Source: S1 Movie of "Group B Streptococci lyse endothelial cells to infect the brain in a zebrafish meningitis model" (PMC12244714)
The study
The authors inject GBS, a cause of meningitis in newborns, into the caudal (tail) vein of transparent zebrafish larvae at 3 days post fertilization, and image the living brain to study how circulating bacteria interact with blood vessels and reach the brain.

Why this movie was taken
It belongs to the part on the shape of brain vessels during infection. It is a live confocal time-lapse of a brain blood vessel in one agarose-mounted, anaesthetised larva. Red: vasculature (fluorescent endothelial cells; exact transgenic line not stated). Green: GBS expressing GFP (COH1 is the main strain used). Single panel. The caption says one image every 5 min for 8 h; the printed clock runs from 0:00:00 to 7:54:32 over 120 frames, or about 4 min per frame. Clock zero is the first frame, not the injection; hours after infection are not stated. The caption says "3 dpi", but this may mean 3 days post fertilization. The scale bar is labelled 70 µm, which seems too large for these vessels, so treat absolute sizes with caution.

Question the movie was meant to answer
Does the diameter of a brain blood vessel change over several hours in a GBS-infected larva, and if so, where and how?

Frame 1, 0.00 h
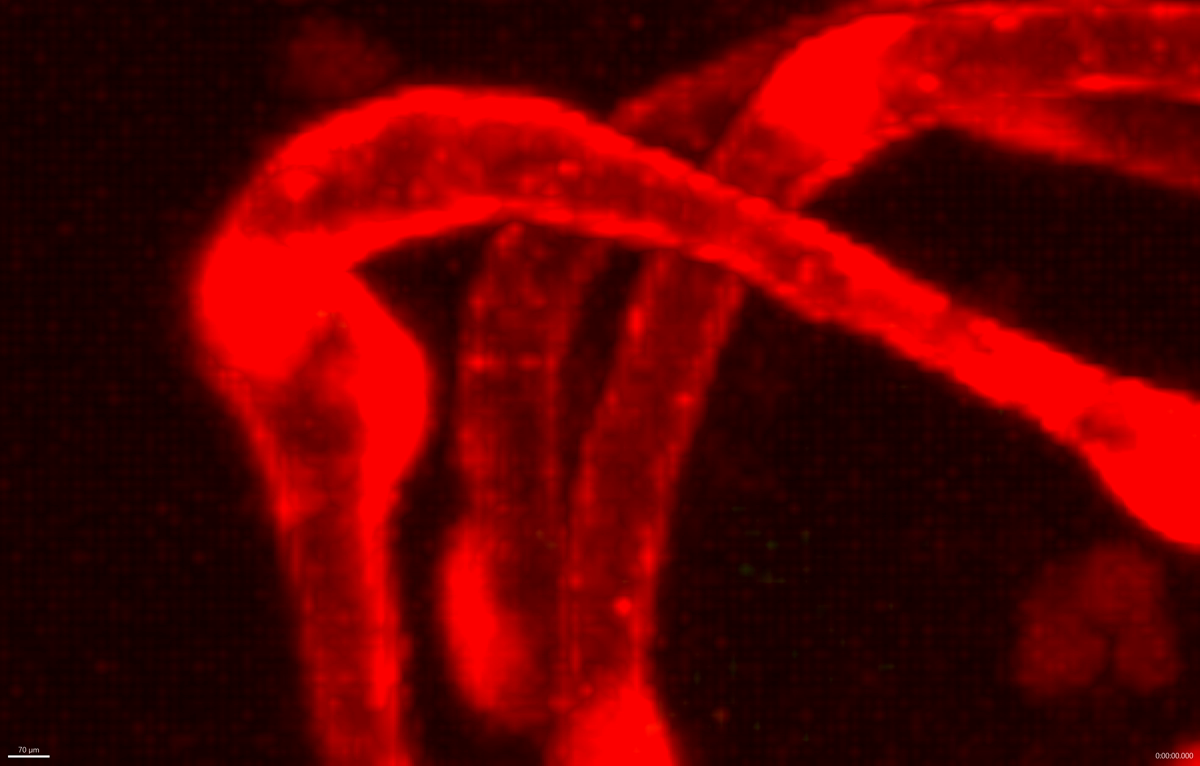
These are small vessels of the larval brain, each a tube of thin endothelial cells wrapped around a blood-filled lumen and sealed at their junctions to form the developing blood-brain barrier. Flow and pressure hold such tubes open, while endothelial cell shape and the surrounding mural cells, still immature at this age and not labelled here, help set their calibre. Circulating GBS could disturb that balance by sticking to the wall, plugging the lumen, injuring endothelium or provoking inflammation, so the experiment follows vessel width over hours.

At the start the network looks continuous and mostly open: the arching vessel and the limbs behind it show bright walls flanking a dimmer core, as expected of a hollow tube. The swellings at the bend and along the limbs are probably endothelial cell bodies, where nucleus and cytoplasm thicken the wall. Beyond the arch the vessel tapers into a segment labelled almost across its width, so its lumen is either narrow or hidden by saturated signal; outer width is the safer measure there. No convincing GBS cluster is visible, only faint GFP-channel specks outside the vessels, close to noise. The dim lobed body in the tissue is unidentified. This is a baseline within infection, not an uninfected control.

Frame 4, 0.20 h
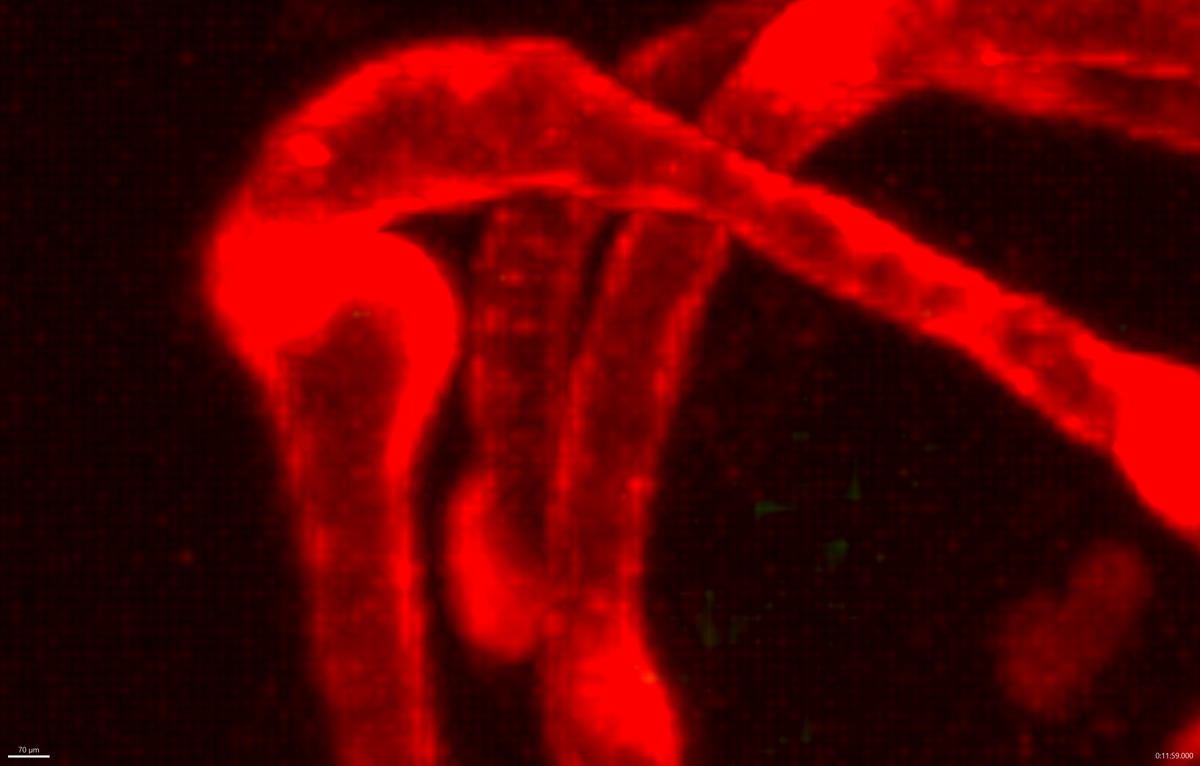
The arching vessel appears to be distending locally: its outer wall bows away from the inner wall, making the crown of the arch about a fifth wider, mostly between 4 and 8 minutes, and the limb below the bend also broadens. The two limbs behind keep nearly their original width, so uniform swelling or drift of the tissue cannot explain it, although a tilt or focus shift of this vessel could contribute. Minutes is fast enough for passive stretch under changed pressure or flow, or for altered wall tone, and too fast for vessel growth by cell division. Which of these acts here is a guess.

Beyond the arch, dim pockets now show within the narrow segment, supporting a lumen there, while its outer width changes little. The dim body in the tissue goes from lobed to elongated, possibly a motile cell. The GFP-channel specks keep changing place and stay near noise, so no visible GBS cluster accounts for the widening.

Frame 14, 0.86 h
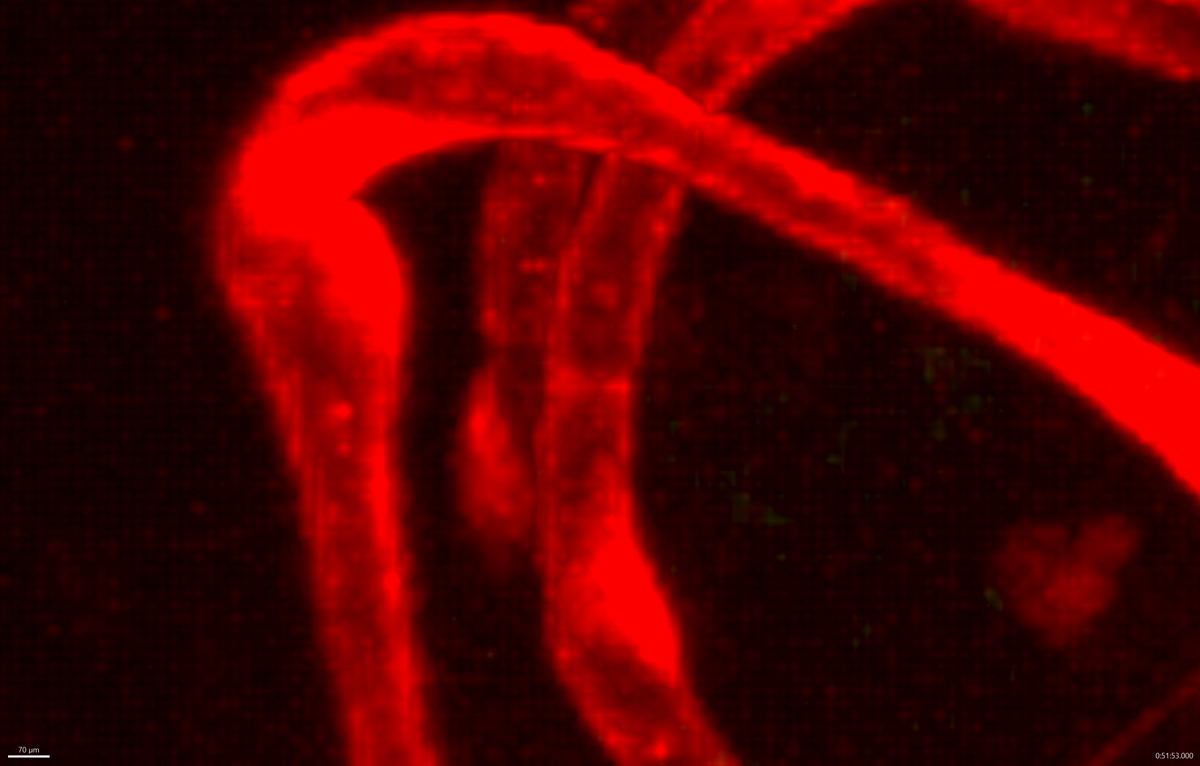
The arching vessel does not hold its distension: the crown narrows, mostly by about 0.33 h, and then fluctuates near its starting width. The earlier widening therefore looks transient, as expected of a wall that stretches and recoils with pressure or tone, or of a brief change in tilt, rather than lasting dilation. The limb below the bend also slims, while the neighbouring limbs change less and all remain open.

The clearer change is in the endothelium at the bend. Its thick mass, first a cap over the limb, spreads along the inner curve into both arms, and the bulge becomes a smoother taper. An endothelial cell body is probably flattening or shifting along the wall, although rotation could mimic this. The narrow segment beyond fluctuates, and its far end loses its dim pocket, but its outer width does not collapse.

The dim body becomes lobed again without clearly migrating away, and no convincing GBS cluster accompanies these changes.

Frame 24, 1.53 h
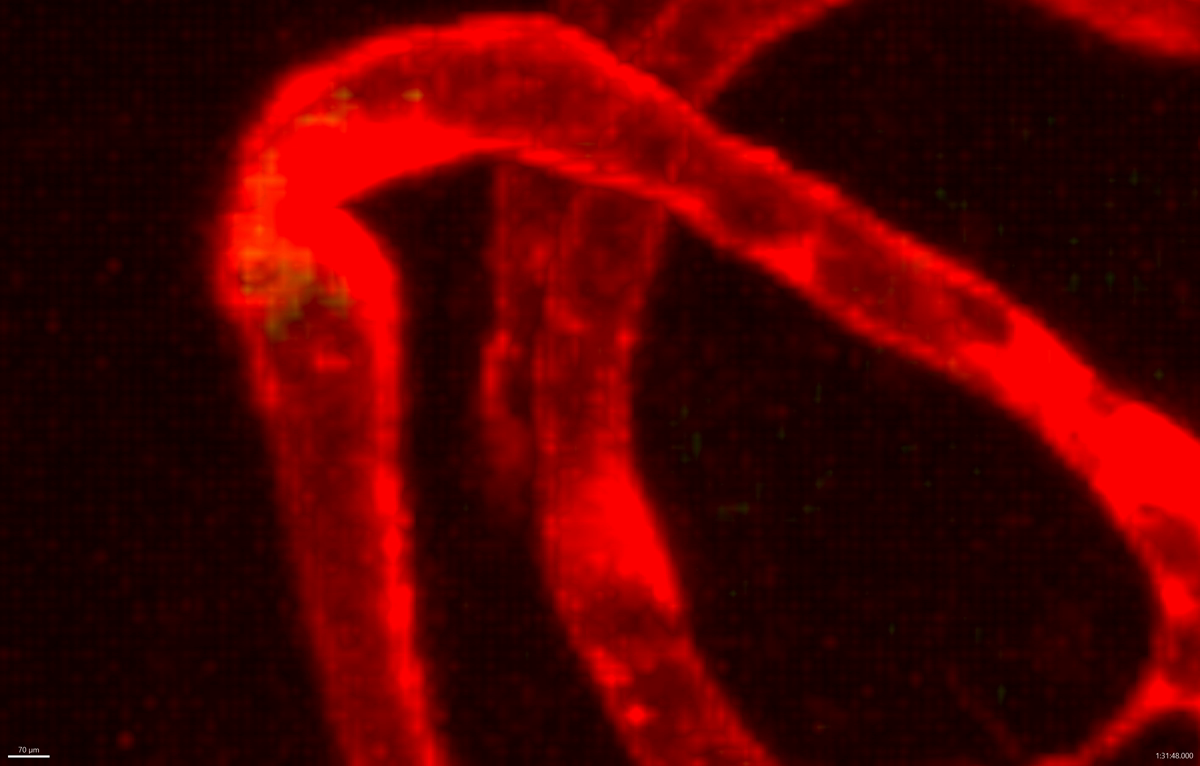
GBS now seems to be accumulating at the bend of the arching vessel: GFP emerges along its outer curve from about 1.2 to 1.33 h, then spreads by 1.53 h into the crown and the top of the limb below. Appearance within tens of minutes suggests capture of circulating bacteria, or of a phagocyte carrying them, more than local division alone. Overlap with the endothelial signal cannot show whether they lie in the lumen, on the wall or inside cells.

The narrow segment beyond the arch then widens by roughly a third or more, mainly between 1.40 and 1.53 h, and a broad, dim lumen opens between its walls. The limb below the bend also broadens; the limbs behind do not clearly follow. Raised pressure, diverted flow or relaxed wall tone could distend these parts, but GFP preceding the widening does not prove cause, and vessel rotation may contribute.

The dim body moves toward the vessel and fades, probably leaving the imaged volume.

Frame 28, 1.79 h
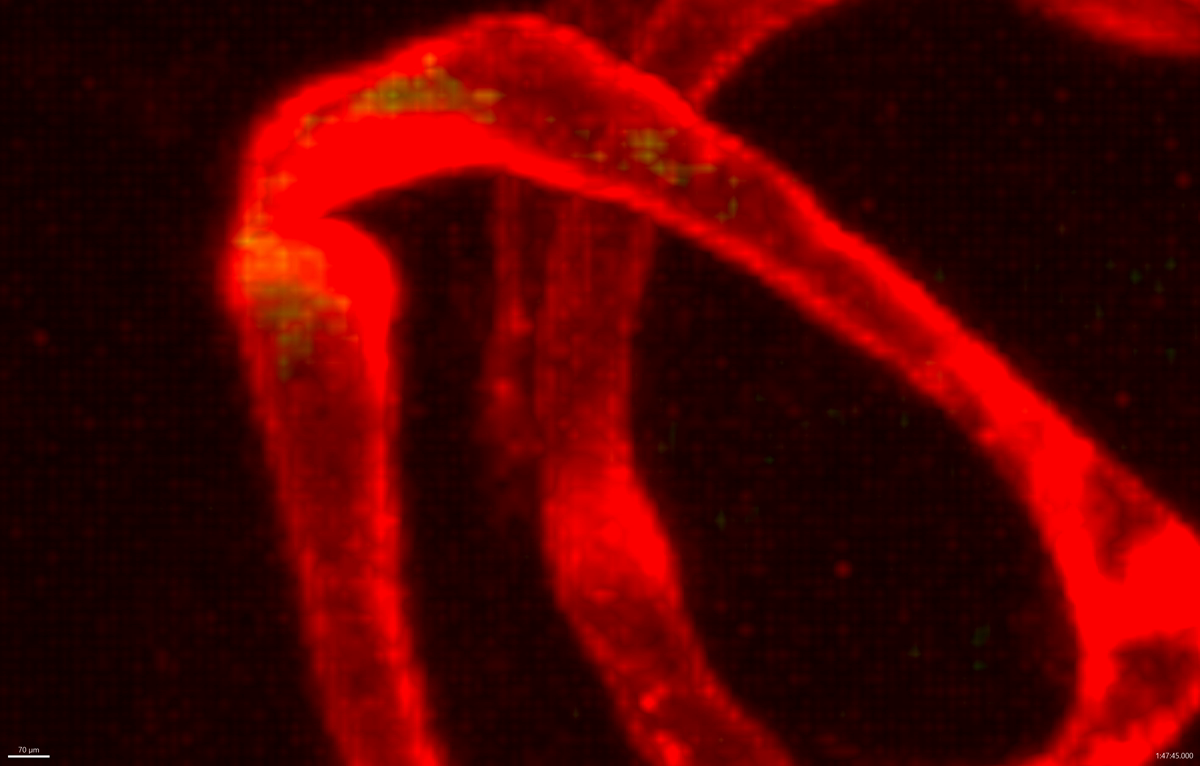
GBS is building up inside the outline of the arching vessel, and its foothold is spreading. The GFP patch at the top of the limb below the bend stays put and strengthens, so these bacteria are probably held there, by adhesion to endothelium or inside a stationary phagocyte. New GFP gathers in the crown from 1.66 h, then farther along the arch at 1.73 to 1.79 h. Some of it looks streaked, as moving bacteria or carrier cells would during scanning. Spread by flow or crawling, with fresh capture, fits this pace better than division alone.

The narrow segment loses its distension: its far part slims by about a third, mostly by 1.66 h, and its broad lumen shrinks. The widening was therefore brief, and GFP accumulation has not yet produced lasting dilation. The crown's outer wall flattens into a peak beside the GFP patch, though causation is unproven.

The far junction also shifts inward while the bend and rear limbs hold position, so local tissue movement or tilt may contribute to the narrowing.

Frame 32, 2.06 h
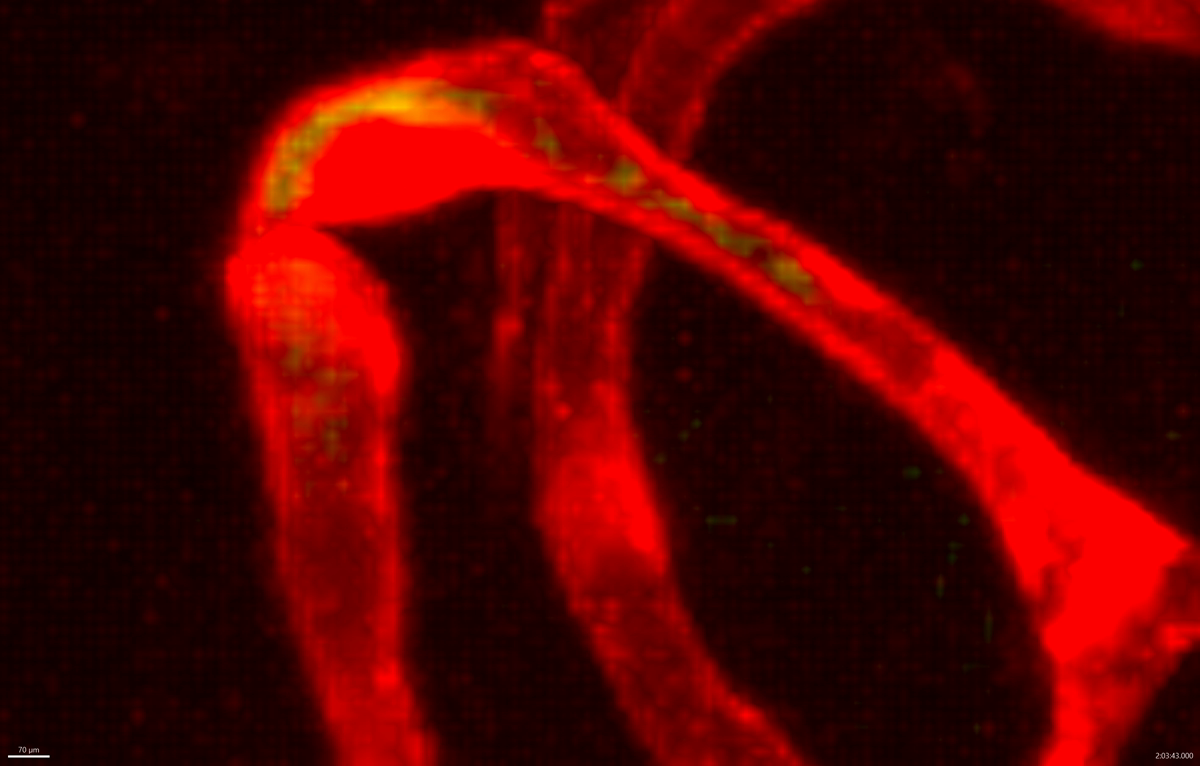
GBS is forming a more continuous column inside the arching vessel. GFP that was patchy in the crown strengthens into a curved band by 1.93 to 2.06 h, hugging the space between the outer wall and the thick endothelial mass. A broken chain also reaches farther down the arm beyond the arch. Its position along the core suggests bacteria or infected phagocytes in the lumen, although wall attachment or uptake remains possible. Continued capture or redistribution by flow fits better than division alone.

The patch I called held in the limb below dims and spreads downward, so it was not firmly fixed.

The arm just past the crown narrows by roughly a quarter as GFP extends along it, while the bend thickens as its endothelial mass bulges inward. The vessel is thus changing unevenly, perhaps through cell rounding or altered tone and pressure; rotation may contribute. Pockets at the far junction appear and vanish, so lasting closure there is not established.

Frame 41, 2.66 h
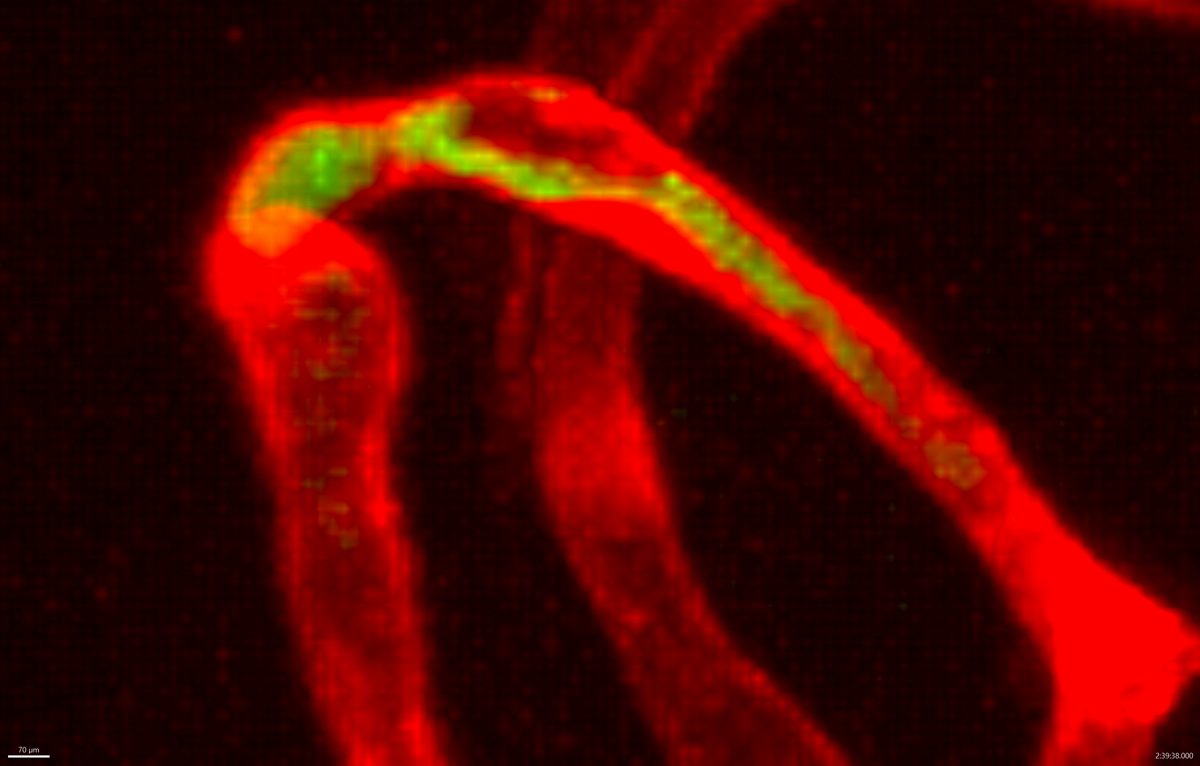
An endothelial cell in the arching vessel appears to divide while GBS becomes a denser, longer column beside it. The thick mass under the crown stays rounded into the lumen to 2.19 h, is cut by a sharp furrow from its tissue side at 2.26 h, and by 2.33 to 2.46 h both halves flatten. One thins at the bend, while the other stretches along the inner wall of the arm. In zebrafish trunk vessels, dividing endothelial cells round up, multicellular tubes can furrow asymmetrically and keep their lumen, and in unicellular tubes the lumen shrinks beside the rounding cell [PMC4610218]. Division is therefore likely, though without a nuclear marker two neighbours moving apart still fit.

The crown lumen, a slit beside the rounded cell, reopens as the halves flatten, so part of the calibre change here may be ordinary cell division rather than infection. GFP fills the bend from about 2.46 h, where the mass thinned, and its front advances down the arm, with a separate clump ahead by 2.66 h. Flow, crawling carrier cells and growth could all contribute. A GFP-free pocket at the crown suggests incomplete plugging, while GFP in the limb below brightens, then disperses.

A waist forms at the furrow. The arm, thinnest near 2.26 h, rewidens to about a quarter beyond its 2.06 h width, so its narrowing was reversible; bacterial filling or raised pressure may distend it.

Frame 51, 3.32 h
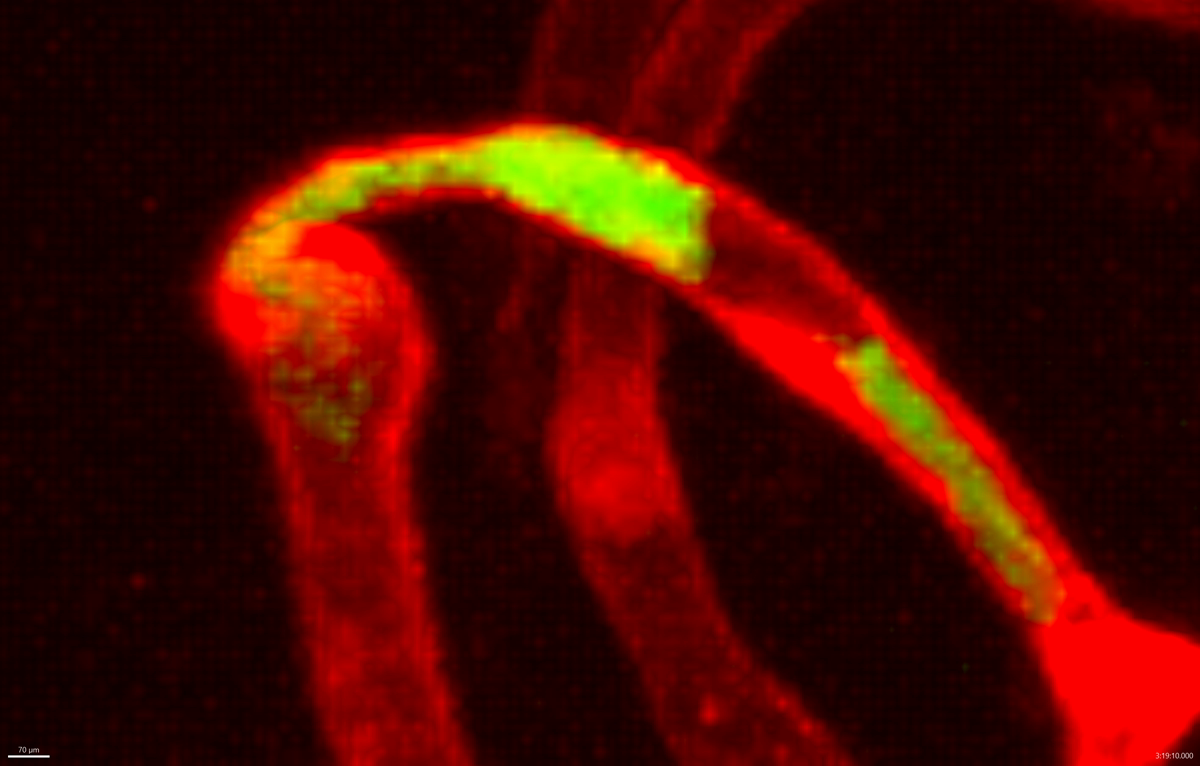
GBS has packed into a dense plug in the crown while its column has split in two. Until 2.92 h bacteria ran beside the GFP-free pocket; by 2.99 h they spread across its end nearer the bend, and by 3.06 to 3.12 h the plug spans nearly the whole lumen and ends in a blunt front. Such speed favours compaction and pushing by flow or pressure, with growth adding to it.

The GFP-free space lies farther along the arm, separating the plug from a second column that reaches toward the far junction. It may be trapped plasma or unlabelled blood cells; a gap that persists with sharp edges suggests little free mixing, though flow itself is not visible. The thick endothelial body on the inner wall also shifts toward the far junction, beyond the drift of the rear limbs.

Calibre is redistributed: the bend-to-crown stretch slims by roughly a third, while the plugged crown stays wide, its walls now thin around the bacteria. The top of the limb below bulges slightly as dim GFP returns there. Bacterial packing may hold the crown open, but this remains a guess.

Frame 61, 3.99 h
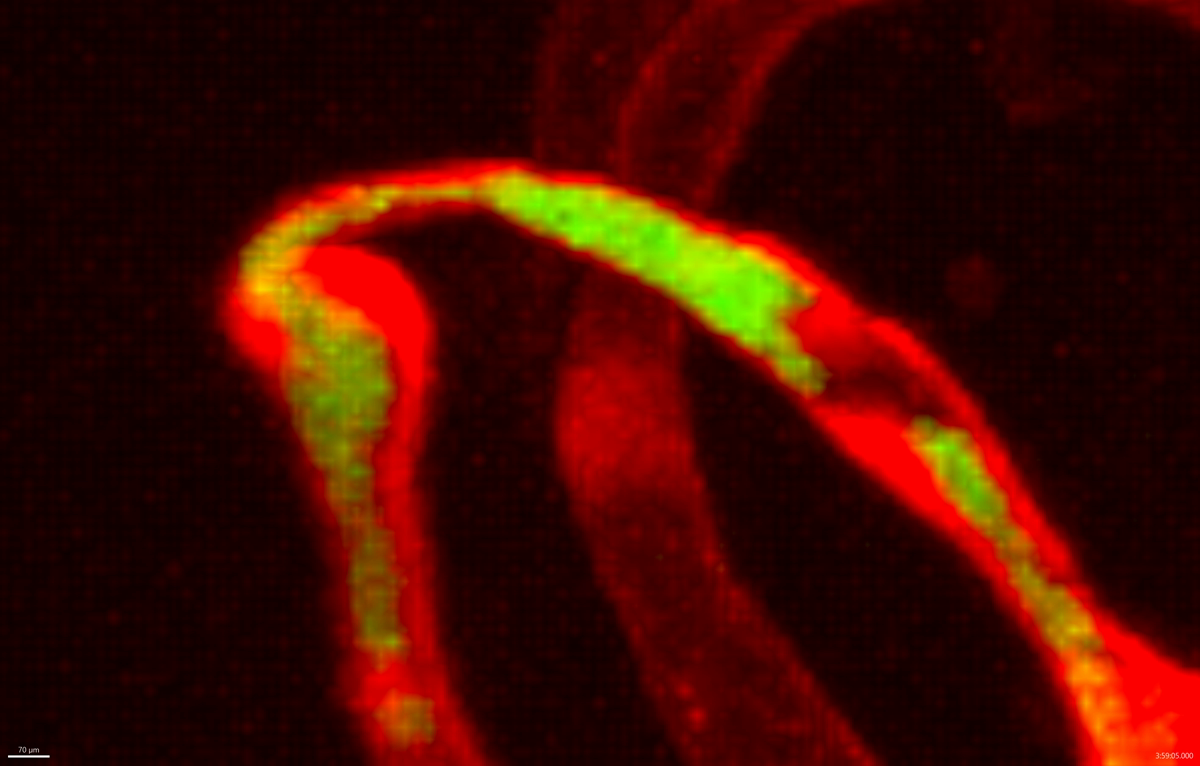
The infected vessel is squeezed around GBS while the bacteria spread along it in both directions. The crown plug lengthens by about two-fifths and slims by about a quarter, yet its projected area barely changes. That is reshaping of an existing mass more than growth, and it weakens my guess that packing holds the crown open.

The plug's blunt front draws out a tongue along the inner wall from 3.39 h. Endothelial signal thickens opposite it from 3.66 h, and the GFP-free pocket shortens, perhaps as an endothelial cell bulges inward or the wall sags. The far column reaches into the junction.

Below the bend, the limb switches between two states. GFP rounds up by 3.52 h and runs down as a thin column at 3.59 to 3.66 h while the limb slims. At 3.72 h the column is gone, bacteria sit in the bend and the limb is wide again around a GFP-free lumen. From 3.79 h the column returns, with a separate clump ahead by 3.99 h, and much of the limb is about a fifth narrower than at the start. A reversal within four minutes is too fast for growth or killing and points to fluctuating pressure or wall tone. The rear limb does not narrow, so the cause is probably local, such as contraction or lost pressure behind a blockage.

